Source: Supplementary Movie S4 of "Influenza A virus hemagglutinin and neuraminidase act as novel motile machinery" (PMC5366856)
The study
The authors label purified influenza A virus particles with a fluorescent dye, put them on glass coated with a receptor-bearing protein, and follow single particles to ask how the two viral surface proteins, hemagglutinin (HA, binds sialic acid receptors) and neuraminidase (NA, cleaves sialic acid), affect their behaviour on the surface.

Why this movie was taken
It shows wild-type A/Puerto Rico/8/34 (H1N1, PR8) virus made by reverse genetics, the reference for two NA mutants filmed the same way. No cells are present. Bright spots are virus labelled with the lipophilic dye R18; the glass carries fixed fetuin (10%, the receptor) mixed with albumin. Single greyscale panel, total internal reflection fluorescence, which shows only particles close to the glass. Images were usually taken every 1 s; playback is 50× real speed. No clock is printed, so the exact duration is unsure. Scale bar 1 µm (in the first frame).

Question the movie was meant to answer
How do individual wild-type particles behave over time on the receptor-coated surface?

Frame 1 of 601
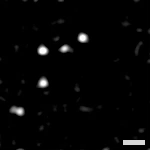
Influenza virus has to solve a binding paradox, and this cell-free system strips it to essentials: virions, and sialic acid receptors on fetuin fixed to glass. Each PR8 particle is a lipid envelope, here carrying R18, studded with several hundred HA trimers and fewer NA tetramers. From other work, a single HA grips sialic acid only weakly, with millimolar affinity, so a virion holds on through many bonds that individually break and re-form. NA cuts sialic acid off the glycans, and because the fetuin cannot diffuse, any receptor destroyed beneath a virus stays lost at that place. The experiment probes how this balance plays out: particles might stay anchored, detach, or exchange bonds and shift along the surface.

At the start, about five bright virus signals lie within the thin illuminated layer at the glass, well separated, which is consistent with HA-mediated attachment, though one frame cannot show whether they are held or moving. Most spots are about half a micrometre wide, set by optical blur rather than by a virion of roughly 0.1 µm. One signal is double, probably two neighbouring virions or a small aggregate, and a dimmer one has a faint shoulder. Much weaker specks cannot be assigned confidently to virus.

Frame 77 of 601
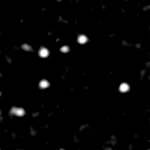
PR8 virions on the same fetuin surface are already behaving differently: most of them hold, while one appears to move in bursts. The five original signals keep their places to within about 0.1 µm, much of it a shared shift that is probably stage drift, so their HA contacts outlast this interval, probably because enough bonds persist while others turn over. One of them nevertheless drops to a dim signal by frame 61 and is bright again in place at 73 and 77. Recovery excludes bleaching, so it may be rocking on its bonds within the thin illuminated layer, or a second virion may come and go beside a dim one.

A bright virion has appeared by frame 11, so it either bound from solution or moved in from outside the field. It shifts by small steps over about 0.4 µm until frame 67. By frame 69 a similar signal lies about 2.1 µm away, and by 75 it is a further 0.7 µm on. If this is the same virus, small shifts gave way to two fast displacements, perhaps after NA cleaved local receptors or enough HA bonds broke together. Release and rebinding, or replacement by another particle, remain possible.

A second arrival, at the field's edge, is gone by frame 39. Another lands by 47, is bright for only a few frames, and stays as a dim signal. Movement direction alone cannot yet reveal NA's contribution.

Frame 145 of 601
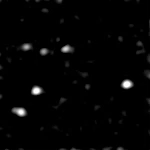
Virus binding is reversible at single sites here, and the interval separates fast rearrangement from slow shifting. The bright virion nearest the double signal, held in place since the start, dims at frames 79 and 81 and is gone from its site by 83, when a similar signal lies about 1.4 µm away on another side of the double signal. That one stays until 97, and by 99 a bright virion sits back toward the first place, about 0.5 µm from it, and then stays nearly put. One virion may have lost its bonds, moved and re-anchored twice, but exchange between particles fits equally well.

At the flickering site the signal switches repeatedly: dim at 85–87, bright at 89–91, dim from 93, bright again from 109 to 131, then mostly dim from 133. The recoveries argue against bleaching alone. A bright virion may visit beside a dim bound one, or one virion may rock on its bonds within the evanescent layer.

Another bright virion is lost between frames 105 and 107, and the flickering site brightens by 109. Relocation is possible, but that site had already switched several times while this neighbour was still in place, so detachment is the simpler reading. The isolated virion, after its jumps, now only creeps about 0.2 µm, more than its neighbours, suggesting gradual bond exchange. NA may drive this, but HA turnover alone remains possible.

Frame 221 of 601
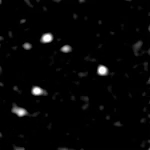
The virions now divide clearly into anchored and mobile ones on the same receptor surface. The isolated virion, which had only crept since its first jumps, moves again in bursts: about 1.0 µm between frames 153 and 155, 0.7 µm between 161 and 163, and 0.5 µm between 203 and 205. Between bursts it rests or creeps by at most about 0.2 µm per step. It turns more than once and ends about 1.3 µm from where it began. It is bright in every sampled frame, so each time most of its HA bonds probably fail together and new ones form within about 2 s. Neighbours stay in place, which rules out stage drift, and the turns argue against simple flow. NA may clear receptors beneath it and favour fresh ones nearby, but motion alone cannot prove that.

At the flickering site, the signal brightens by frame 153 and stays mostly bright, shifts slightly by 183, then jumps about half a micrometre between 199 and 201, leaving nothing behind. This favours one virion rocking on few bonds before re-anchoring, over my earlier idea of a visitor beside a dim bound virion.

Of the dim neighbours, one fades in place while the other keeps its brightness, so uniform bleaching does not explain the difference.

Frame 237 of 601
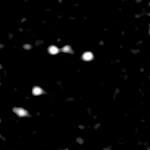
The mobile virions again move in a stop-and-go fashion: they break most or all of their HA bonds, relocate quickly, then become held again. The isolated virion covers roughly 0.9 µm between frames 223 and 225, at most about 2 s if images came every second, then stays nearly put through frame 237. This is its longest jump since the one near frame 154, and it is again followed by a pause rather than steady travel.

The bright virion between the two dim ones only jitters until frame 232, then by 237 shifts about half a micrometre to lie beside a dim neighbour. The faint bridge between them is probably overlapping blur, not contact.

The two moves occur at different times and in nearly opposite directions while the other virions hold, which argues against flow or drift. Receptor loss through NA could trigger such releases, leaving the virion to re-anchor where sialic acid remains, but chance HA unbinding would look similar. Whether contact with the surface is lost during a jump is unresolved.

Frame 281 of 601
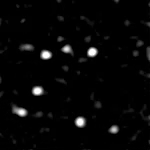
The two mobile virions now creep rather than jump, so stop-and-go covers only part of their behaviour. The isolated one shifts about 0.3 µm by frame 274. The bright one between the dim neighbours barely moves until frame 252, then slides roughly 0.35 µm away, with no sampled step above about 0.2 µm. Each ends a few virion diameters from its start, so all its original HA contacts must have been replaced. Small steps at steady brightness suggest that only some bonds break at once while others keep the virus attached. NA could bias this exchange by destroying receptors behind the particle, but random HA turnover could also produce it. The virions head in nearly opposite directions while the lower pair holds, which rules out drift. The bridge disappears as they separate, which supports blur over contact.

Two more virions appear and are held: a dim one by frame 252 and a bright one between frames 266 and 274. The surface therefore still offers receptors, at least at those sites.

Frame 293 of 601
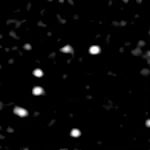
Virions now switch anchorage almost instantaneously, with jumps far outrunning the recent creep. At frame 285 the bright virion near the dim neighbours appears at reduced brightness in both its old and new places, about 0.9 µm apart, and by 287 it is bright only at the new one. If that is one exposure rather than two blended frames, a single virus left and re-anchored within about a second, which favours relocation over exchange between particles. No signal marks the route, so it probably lost nearly all its HA bonds and briefly lifted off or diffused rapidly.

A second bright virion jumps roughly 0.5 µm between frames 287 and 289, then holds. The dim recent arrival beside it disappears by 291, when a brighter signal sits about 1.5 µm away; this could be the same virus or a new one. The first two jumps are nearly parallel but not simultaneous, and the lower pair holds, so a uniform drag is unlikely. NA could have weakened their footholds, but chance unbinding remains possible.

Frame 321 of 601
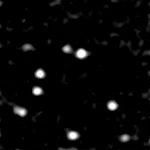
The virions keep exchanging anchorage site by site while most of the population stays held. The upper bright virion creeps about 0.3 µm by frame 307 and pauses, drops to roughly half brightness in place at 315, and by 317 is bright again about 0.4 µm away, beside a dim neighbour. Partial HA-bond exchange probably explains the creep. The dimming just before the larger step suggests that many bonds fail first, letting the virion tilt or rise in the evanescent layer before it re-anchors, although leaving during the exposure would look similar.

The virion at the field's edge is gone by frame 305, when a dimmer one appears about 1.2 µm away and stays; this may be relocation or a new arrival. Another bright virion appears by frame 316, then moves about 0.5 µm by 321, so early attachment need not be firm. Its source is unknown.

Several others, including the double signal, barely move, so neither drift nor flow alone fits. NA cleaving receptors unevenly could produce this contrast, but so could differences in bond number or local fetuin density.

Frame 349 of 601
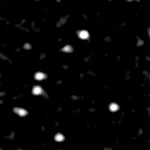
The virions show that coming to rest does not mean stable anchoring: the upper bright one, which I said lay beside a dim neighbour, creeps about 0.3 µm by frame 340. At frames 344–345 it is dimmer in nearly the same place. At 347 a weakened signal remains there while a faint one appears about 0.65 µm away, and by 349 only the new site is occupied, by a bright virion. One particle leaving and arriving fits this better than independent exchange, if frame 347 is a single exposure; the earlier dimming probably means it loosened its HA bonds and tilted or rose in the evanescent layer.

A second bright virion holds until about frame 330, then travels roughly 0.6 µm in several uneven steps without dimming, more like partial bond exchange. The dim virion beyond it is lost by frame 326; such an abrupt loss favours detachment over gradual bleaching.

The double signal and the dim virions hold, and one bright virion moves only slightly toward its neighbour. Mobility therefore varies between particles and over time; NA could drive this by depleting receptors locally, but that is not shown here.

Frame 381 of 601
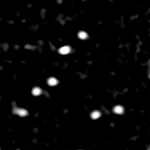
A newly seen virion swaps footholds beside a dim, anchored one. It appears about 0.6 µm from it by frame 354, holds, dims at 365, then is bright again by 370 on another side of that neighbour, roughly 0.6 µm from where it had been. This repeats the dimming before the jump at frame 344, as if the particle loosens its HA bonds and tilts or lifts before re-anchoring. By 376 the two signals merge into one elongated spot that persists. They lie too close to resolve, so contact is unproven; NA is known to strip sialic acid from virions' own glycoproteins, which normally limits clumping.

The lowest virion creeps until 370 and is gone by 376, when a bright one sits about 2.2 µm away and stays, through long relocation or detachment plus a new arrival. Another barely shifts until 376, then moves about 0.65 µm by 381. The virion below it, the upper one and the double signal hold, so bonds fail particle by particle. That fits uneven NA depletion of receptors or chance HA unbinding.

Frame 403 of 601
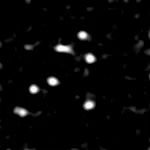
The PR8 virions again pass from re-anchoring to complete release, and the surface captures one again far away. The virion beside the one that arrived near frame 376, which had only crept before, jumps about 0.6 µm by frame 383 and shifts slightly until 389, then is gone by 391. Such an abrupt loss at full brightness favours detachment over bleaching. A dim signal appears about 3.4 µm away at frames 396–397 and is bright by 399; if it is one particle settling, it was probably approaching the glass or forming enough HA bonds to be held close. It could be the lost virion rebinding or a new one.

The released virion's former neighbour largely holds through frame 399, then moves about 0.6 µm by 403. The top virion keeps its place but dips to about half brightness at 387, as if briefly loosened, and the double signal stays put. The merged signal lengthens unevenly, which suggests that its two virions shift relative to each other rather than forming a rigid clump, though they remain unresolved. NA depletion could explain movement before release, but random HA unbinding could too.

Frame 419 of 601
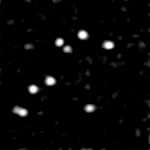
The pair of virions I called merged comes apart, so they were two independently bound particles rather than a fused or tightly bound clump. The signal is still elongated at frame 406 and kinks by 408. The brighter virion then moves away in small steps, about 0.3 µm in all, while its dimmer neighbour nearly holds its place, and by 419 the two are separate, roughly half a micrometre apart. Any HA contact with sialic acid between the particles was weak or absent, which would fit NA having stripped their own glycoproteins, though mere proximity explains it too.

The bright virion nearest them first shifts about 0.3 µm, then turns and creeps until 411. By 414 a virion of similar brightness lies about 0.9 µm away, with nothing left at the old site, and it barely moves afterwards. Small steps probably exchange some HA bonds before most fail together. The turning path does not clearly revisit old ground, which NA depletion would predict, but so brief a track cannot exclude chance. The other virions shift little, so bonds again fail particle by particle.

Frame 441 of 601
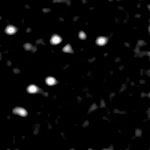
The virions show that weakening of the hold need not end in release. The rightmost virion creeps about 0.4 µm in all, falls to a faint signal at frame 434, and is bright again by 437 in nearly the same place. Recovery rules out bleaching, so it probably lost many HA bonds, tilted or lifted in the evanescent layer, then re-formed bonds close by; a brief release with recapture is possible. Dimming before a jump, seen earlier, is therefore not a reliable sign of departure. The upper virion is dim at 441, its outcome still unknown.

The lowest bright virion, by contrast, is gone between frames 423 and 426, probably by detachment. A bright one appears beside the formerly merged pair by 430, holds through 434, then is gone by 437, when another sits about 2 µm away. Whether one virus made these hops is unproven. The newcomer left while its neighbour stayed, so proximity again did not mean lasting cohesion. The double signal and lower pair hold, leaving uneven NA depletion or chance unbinding as explanations.

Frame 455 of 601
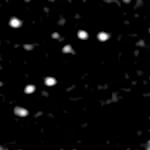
The virions show that motion need not run one way. The bright one at the upper left shifts about 0.45 µm by frame 443 and a little further by 446. It then turns back, passes within roughly 0.1 µm of its starting place by 453, and lies beyond it at 455. It stays bright in every sampled frame, so it probably swaps HA bonds while held close, though brief hops could be missed. Returning so near old ground means NA had probably not stripped all the receptors there, which weakens a strict picture of escape from depleted patches; random HA turnover explains the reversal more easily.

The virion left dim at frame 441 is bright again by 443 in the same place and holds, so it probably tilted or lifted and was recaptured. Its right-hand neighbour shifts about 0.25 µm over those frames, then nearly stops. Another, steady through 453, leaves only a dim signal about 0.2 µm away at 455, either a loosened virion or one unmasked by departure. The lower virions largely hold, which excludes drift.

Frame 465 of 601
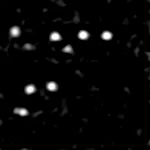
Two virions nearly let go and are held again, so a partial loss of grip now looks like a recurring state of bound PR8. The one left dim at frame 455 is bright by 460, within about 0.1 µm of the dim signal, which favours my loosened-virion reading over a neighbour unmasked by departure, though a new arrival landing there would look similar. The rightmost virion, probably the one that flickered near frame 434, is faint at 457 and 460, then recovers by 463 to 465, about 0.15 µm away. With 1 s images it stayed loose for at least about 3 s, perhaps tethered by a few HA bonds with most of its envelope tilted out of the evanescent layer.

The upper-left virion holds until 460, then shifts about 0.35 µm by 463. A lower virion moves about 0.2 µm in a similar direction, but only after 463, while its neighbour and the double signal hold, so drift is unlikely. Such recapture implies usable receptors remain nearby; NA's part is still unproven.

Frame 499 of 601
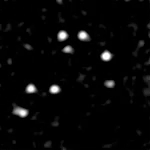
The virions again let go, jump and hang on loosely, each at its own time. The upper-left one, which kept relocating in the previous intervals, is gone by frame 467 at full brightness, with no new bright signal appearing elsewhere, so it probably detached completely rather than bleached.

The rightmost virion shifts slightly until 475, then by 476–477 sits about 0.9 µm away, undimmed, and afterwards moves only about 0.15 µm. Most of its HA bonds probably failed together, and new ones formed on intact receptors.

Its neighbour instead stays in place but dims for brief moments, near frames 471, 477 and 493, and is bright between them. This suggests repeated loosening and recapture at one site within a few seconds, so receptors there are probably still usable.

Only between 497 and 499 does another upper virion shift about 0.35 µm, while one of the lower pair creeps less far and the double signal holds, which argues against drift. A dim signal at 499 may be a virion arriving. NA depletion and random HA turnover still both fit.

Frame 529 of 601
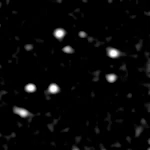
The virions mostly stay attached over these roughly 30 frames, and what movement there is comes as slow exchange rather than long jumps. The dim signal I noted at frame 499 is brighter by 501 and persists, so it was probably a newly arriving virion settling as HA bonds drew it closer to the glass. Its anchorage is not fixed, because after frame 519 it shifts about 0.2 µm and then nearly stops.

The rightmost virion creeps about 0.35 µm at undimmed brightness until 519, pauses, then turns slightly by 529, as if some HA bonds always hold while others are replaced. NA could promote that early one-way progress, but random turnover can produce a track this short.

Its flickering neighbour weakens at 521, is dim at 523, bright at 525–527 and dim again at 529, almost in the same place throughout. Recovery within a few seconds favours repeated loosening over departure revealing a dimmer virion, though the outcome of the last dip is not yet known. The dim virions, double signal and lower pair barely move.

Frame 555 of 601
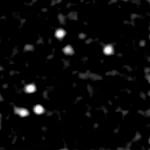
One of the lower pair, which had become fairly steady after its earlier jump and creeping, now shows that this anchorage too was reversible. It holds at full brightness through frame 551 and is gone by 553; by 555 an equally bright one sits about 1.1 µm away beside the double signal, separated by a gap. It probably lost nearly all its HA bonds and re-anchored within a few seconds, though a newcomer could have replaced it. Its partner stays put.

The virion that settled after frame 499 is lost between 537 and 539, just when a bright signal shows at the field's edge about 1.8 µm away; that signal is gone by 541. It may have hopped there and left, or it may have detached while another virion touched down briefly. Either way it had only partly consolidated its hold.

The flickering virion is bright again by 533, supporting loosening over departure at 529, then dims in place by 555. The rightmost one creeps about 0.25 µm until 542, then mostly jitters. NA may have depleted receptors during the hold, but a late chance failure of HA bonds fits as well.

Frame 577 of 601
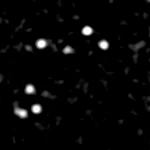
One virion swaps footholds in a single jump, while its flickering neighbour regains its grip. The bright virion at the upper left is gone by frame 559, when an equally bright one sits about 1 µm away, near a dim anchored virion, and it barely moves afterward. It probably lost nearly all its HA bonds and re-anchored on fresh sialic acid.

The flickering virion, dim at 555, is bright by 559 within about 0.1 µm of its former place. That again favors loosening and recapture over bleaching, although the upper-left virion could instead have landed there.

Both the flickering virion and the rightmost one then hold until 573, and by 577 each has shifted about 0.3 µm. Their paths converge and share one component, so a brief local flow cannot be excluded, but the other virions hold, so it was not stage drift. Such abrupt release after a pause could follow NA depleting receptors underneath, though chance HA unbinding fits equally well.

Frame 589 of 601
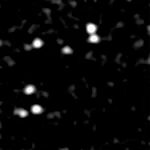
Two virions walk toward each other without losing brightness, mainly through slow bond exchange. The rightmost one shifts about 0.2 µm between frames 577 and 579, creeps slightly through 587, then moves another 0.25 µm by 589. The flickering one stays bright and creeps only about 0.2 µm, so their centres close from roughly 1 µm to 0.5 µm. Both probably keep some HA bonds while others break and re-form. The apparent bridge at 589 is probably overlapping blur, since similar pairs came apart earlier, so it is not evidence of HA–sialic acid contact between particles.

The upper-left virion, held since its jump, also shifts about 0.2 µm between 587 and 589, toward its dim neighbour. It and the flickering virion move in opposite sideways directions while the lower group holds. That weakens the local flow I could not exclude before and favours particle-by-particle exchange. NA depletion could help drive each step, but random HA turnover explains the pauses and approach equally well.

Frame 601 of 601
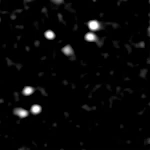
The virions finish as they behaved throughout, with sudden re-anchoring and slow bond exchange side by side. The upper-left virion jumps about 0.7 µm between frames 589 and 591, undimmed, then holds to the end. Its dim neighbour remains visible until about frame 599, so the two were not a bound clump.

The two converging virions draw to about 0.4 µm by frame 593, slide past each other sideways and separate to nearly 0.6 µm by 601. Because their spacing changes as they turn, they are not a rigid doublet, and the bridge disappears as they part, again fitting blur. The lower group barely moves, so drift is minor.

Overall, wild-type PR8 virions are held, creep, jump, loosen or disappear, with changes at different times, as expected of many weak, reversible HA bonds. NA destroying nearby receptors could tip this balance toward motion, but nothing here isolates its role; the NA mutants are the test.

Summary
PR8 virions hold fixed fetuin through many weak HA–sialic acid bonds, known from other work to break and re-form, while NA can destroy receptors within reach. Frame number gives roughly seconds if images came every second, so the movie probably lasts about 10 minutes.

Most virions first hold place, but a newly arrived one jumps about 2.1 µm (67–69) and again 0.7 µm (73–75). It is the isolated virion that later moves in bursts of 0.5–1.0 µm (153–155, 161–163, 203–205, 223–225) with pauses between. Others creep at steady brightness (252–281), probably replacing some HA bonds while others hold, or jump about 0.9 µm within roughly a second (285–287), probably losing nearly all bonds. Some dim and recover in place (repeatedly from 61 to 153, then 433–435, 455–465, 523–525), probably loosened, and some vanish abruptly (105–107, 389–391, by 467). New virions attach throughout, so usable receptors remain. Jumps and creep continue from 555 to 601, while the double signal and the dim upper virion present from the start stay anchored. Shared drift is only about 0.15 µm over the whole movie, and moves go in differing directions, so drift or steady flow cannot explain them.

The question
Wild-type particles do not share one behaviour. Some stay anchored throughout, others alternate pauses with creeping or jumping, and some detach. Diversity and reversibility of binding are clear: see jumps at 67–69, 223–225 and 285–287, creep at 252–281, and loss by 467. This agrees with reports that PR8 moves randomly by gradual crawling with occasional rapid gliding (PMC5752937). Identity across long jumps is uncertain, because particles look alike and may be exchanged through solution, and a field of about ten particles gives no reliable proportions.

This movie alone does not separate HA from NA, since random HA turnover could fit most single tracks. The companion movies point to NA. Counting sites vacated by more than 0.2 µm between samples two frames apart gives about 41 per 1,000 particle-steps here, 18 for the NA catalytic-site mutant R278K and 2 for R103K. None occurred in a movie of another strain, Aichi2, with the NA inhibitor zanamivir. So HA bond turnover without normal NA seems to produce little movement. Each condition is one small field, and how much NA activity each mutant keeps is not shown.

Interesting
1. The bright virion near the double signal, which I often called held, changes its behaviour. It leaves by frame 83; a similar one sits about 1.4 µm away until 97, then by 99 one is bound 0.5 µm from the first place. Measured against the double signal, that one is nearly still until about 361, then shifts about 0.4 µm, mostly one way, by 601. This could be motion biased by receptor cleavage behind it after a long hold. Confidence is moderate for the motion, low for the cause and for identity across 81–99. Test with oseltamivir or zanamivir and many long tracks.

2. The double signal and the dim upper virion keep the same spacing, within about 0.05 µm, from frame 1 to 601 while bright virions move. They may have little active NA, dense receptors, or be nonspecifically stuck debris. Confidence is high for immobility, low for the reason. Test by staining HA and NA on tracked particles, and on albumin-only or desialylated glass.

3. Virions dim and recover in place, perhaps an intermediate state tethered by few HA bonds. At frames 285 and 347 one virion seems to show at both its old and new sites, and at 81, 315 and 345 one dims just before a jump, so loosening may be a step toward relocation. Such dips were rare in the R103K movie and absent with zanamivir, so NA may promote them. Confidence is moderate, since exchange is possible and most dips come from a few virions. Test with faster imaging, alternating TIRF and epifluorescence, and varied receptor density.

